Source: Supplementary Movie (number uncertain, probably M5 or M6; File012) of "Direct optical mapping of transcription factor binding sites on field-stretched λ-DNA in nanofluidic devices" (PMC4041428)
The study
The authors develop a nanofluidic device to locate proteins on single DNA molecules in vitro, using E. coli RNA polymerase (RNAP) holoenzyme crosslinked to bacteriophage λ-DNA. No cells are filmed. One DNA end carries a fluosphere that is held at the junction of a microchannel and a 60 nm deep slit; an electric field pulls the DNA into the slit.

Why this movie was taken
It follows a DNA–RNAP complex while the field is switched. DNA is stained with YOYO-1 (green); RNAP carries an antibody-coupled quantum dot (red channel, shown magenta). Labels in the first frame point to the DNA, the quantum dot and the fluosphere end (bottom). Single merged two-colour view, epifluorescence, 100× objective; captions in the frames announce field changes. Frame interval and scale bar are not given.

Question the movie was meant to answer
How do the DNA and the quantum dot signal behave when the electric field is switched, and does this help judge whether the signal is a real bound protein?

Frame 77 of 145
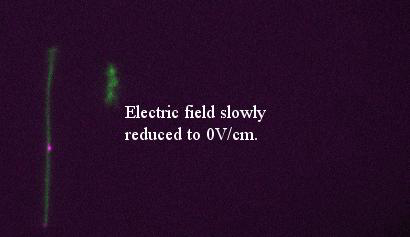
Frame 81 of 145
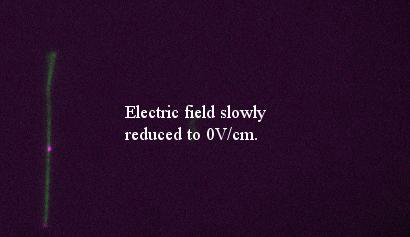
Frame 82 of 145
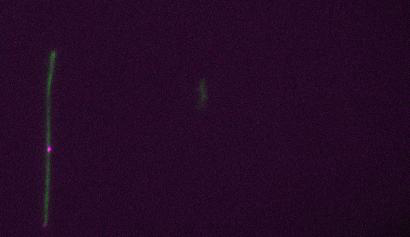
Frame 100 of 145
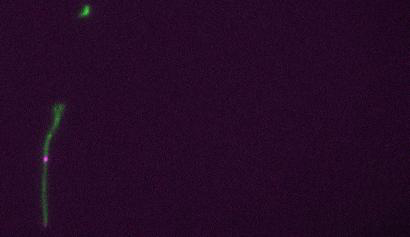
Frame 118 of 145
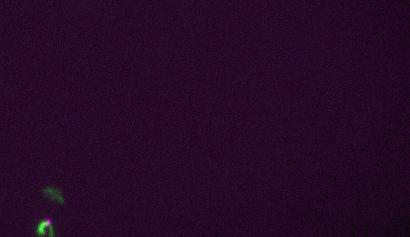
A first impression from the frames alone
The dot almost stops while the outer DNA collapses, leaving the anchored segment straight after the drive has vanished. Seen: from frame 91 to 100 the dot moves toward the anchor by only about 1% of the starting tether length while the tip retreats by about 10%. The anchor-dot segment stays straight at about 80% of its starting length, although free DNA slows to a standstill. The dot then moves about 4% in three frames (100-103). Inference: with little pull left from beyond, something may be holding this segment taut, and drag or brief sticking of the RNAP-antibody-dot complex in a 60 nm slit would do it. Established alternative: a tethered polymer relaxes from its free end inward, so the anchored part is expected to lag. On re-extension the same anchored length (frame 136) goes with a longer outer part than in frame 100, so the two segments do not retrace one curve at low tension, whereas they nearly do at high tension (frames 140-144).

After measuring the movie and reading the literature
Protein label seems to catch as DNA recoils
In the one DNA molecule filmed during a slow fade of the electric field, the quantum-dot-labelled protein spot halts for about a dozen frames and then jumps towards the anchor, most likely because the complex briefly catches on the wall of the 60 nm slit, although the wall contact itself is not seen.

This is one molecule in one retraction. No dot-free tether and no second labelled molecule was filmed on a slow ramp, so the decisive control could not be run. The only other retracting dot, under a fast switch-off, does not pause.

When the field holding a stretched DNA is lowered, tension falls most at the free end, so the outer DNA should shorten first. The question is whether the dot merely follows this rule or is held.

The observation stands. From frame 91 to 100 the dot moves 0.9% of the tether length while the tip retreats 8.6%; over frames 90-102 it moves 2.5 px against 41 px, then drops 7.6 px in one frame. The drive is not simply gone: nearby free DNA stops around frames 99-101 and then runs backwards, and the dot lets go as that begins.

Part of the lag is ordinary. Quasi-static theory puts the dot within about 3 px for frames 92-100 and 5-6 px out at 102. Earlier, in frames 82-90, it predicts the dot 1.7-4.8 px farther out than seen, opposite to holding, which points to bias in the model.

The stronger evidence is sideways motion. In both late pauses (2 of 2) the dot is a still point: sd 0.11 px in frames 96-101 while DNA on either side wanders by more than 1 px. The stretched tether has no such point. Nor does the early tread at 68-76, and a coarser measure shows the node less clearly. The DNA bends at the dot by 13-19 degrees in frames 96-99, but not in 101. Later, outer DNA falls past the dot, leaving it atop an inverted loop.

A simulated chain given the measured drive loses 24-41 px at the dot, or 12-23 px with heavy drag. A pinned dot reproduces the still point, at roughly 0.07 pN. The simulated tip collapses too fast in every version, so the numbers are rough.

I conclude that in these two pauses the complex was probably pinned and released (about 70%). The pause, stillness and jump are seen; the wall contact, the part that touches and the role of low tension are inferred. Polymer relaxation, drag or a contact on neighbouring DNA remain possible.

The paper prints this molecule in Fig. 4 but does not remark on the pause in what I read, and its supplement reports no notable sticking. Protein sticking in nanochannels is a known nuisance, so this is a new instance of a known kind. The dot still travels with the DNA, so its attachment is not in doubt.

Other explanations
1. Ordinary inward relaxation of a tethered polymer. Explains part of the lag: quasi-static theory is within ~3 px of the dot for frames 92-100 and 5-6 px off only at 102. Does not give a lateral node with a 12-frame halt and a one-frame jump. As sole cause about 12%.
2. Linear extra drag of the bulky label. Also lowers lateral motion and would leave the dot behind in the loop, but 20 bead units of drag still fails to halt it. About 7%.
3. Contact or entanglement of DNA right beside the dot (PVP, knot). The node is located only to about 8 px. About 7%.
4. Stepwise lowering of the field. Free DNA slows gradually and the tip moves 41 px during the halt. It may contribute to the early tread at 68-76, where the tip also slows. As cause of the late pauses about 2%.
5. Image artefact. No repeated frames; dot centroid comes from red plus blue. About 2%.

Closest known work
Nearest, opened: PMC4041428 itself. Same molecule in Fig. 4; names wall adsorption as a general hazard and reports it as minimal; pauses not reported in what I read. Left as new: the measured halt, lateral node and jump of a bound label in one slow retraction.
PMC6473708 (opened by keyword): review of end-tethered polymers in microchannels; gives the quasi-2D force-extension relation and relaxation theory; no mid-chain label pinning in passages read.
PMC12377632 (opened by keyword): end-labelled quantum-dot lambda DNA in flow with surface passivation and simulations; wide flow cell, no stick-slip in passages read.
PMC4686980 (search opening only): quantum-dot UvrA2 on DNA probed with an optical trap.
Persson et al. 2012 (lipid passivation in nanofluidics), cited by the supplement: not found, not read.
Searches at checks match titles and abstracts of open papers only, so absence is weak evidence.

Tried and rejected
First bead-chain runs were numerically unstable and are not used; a check uses a smaller step and matches the observed tip at frames 86-94, then falls below it (124 against 134.5 px at frame 97). Tip and inner-flux values are unreliable at frames 27, 83-86 (passing DNA) and after 117. A lateral node also appears by chance away from the dot (77-82, near y = 91), so short windows alone are weak. Unequal steps after frame 104 are not used as proof, because the slack DNA then fluctuates by several px. The dot does not pause during re-extension, frames 133-137. Passivation movie File010: 4 of 47 six-frame windows hold a spot above 6 sd against 0 after shuffling; brief and not clearly sticking, so not used.

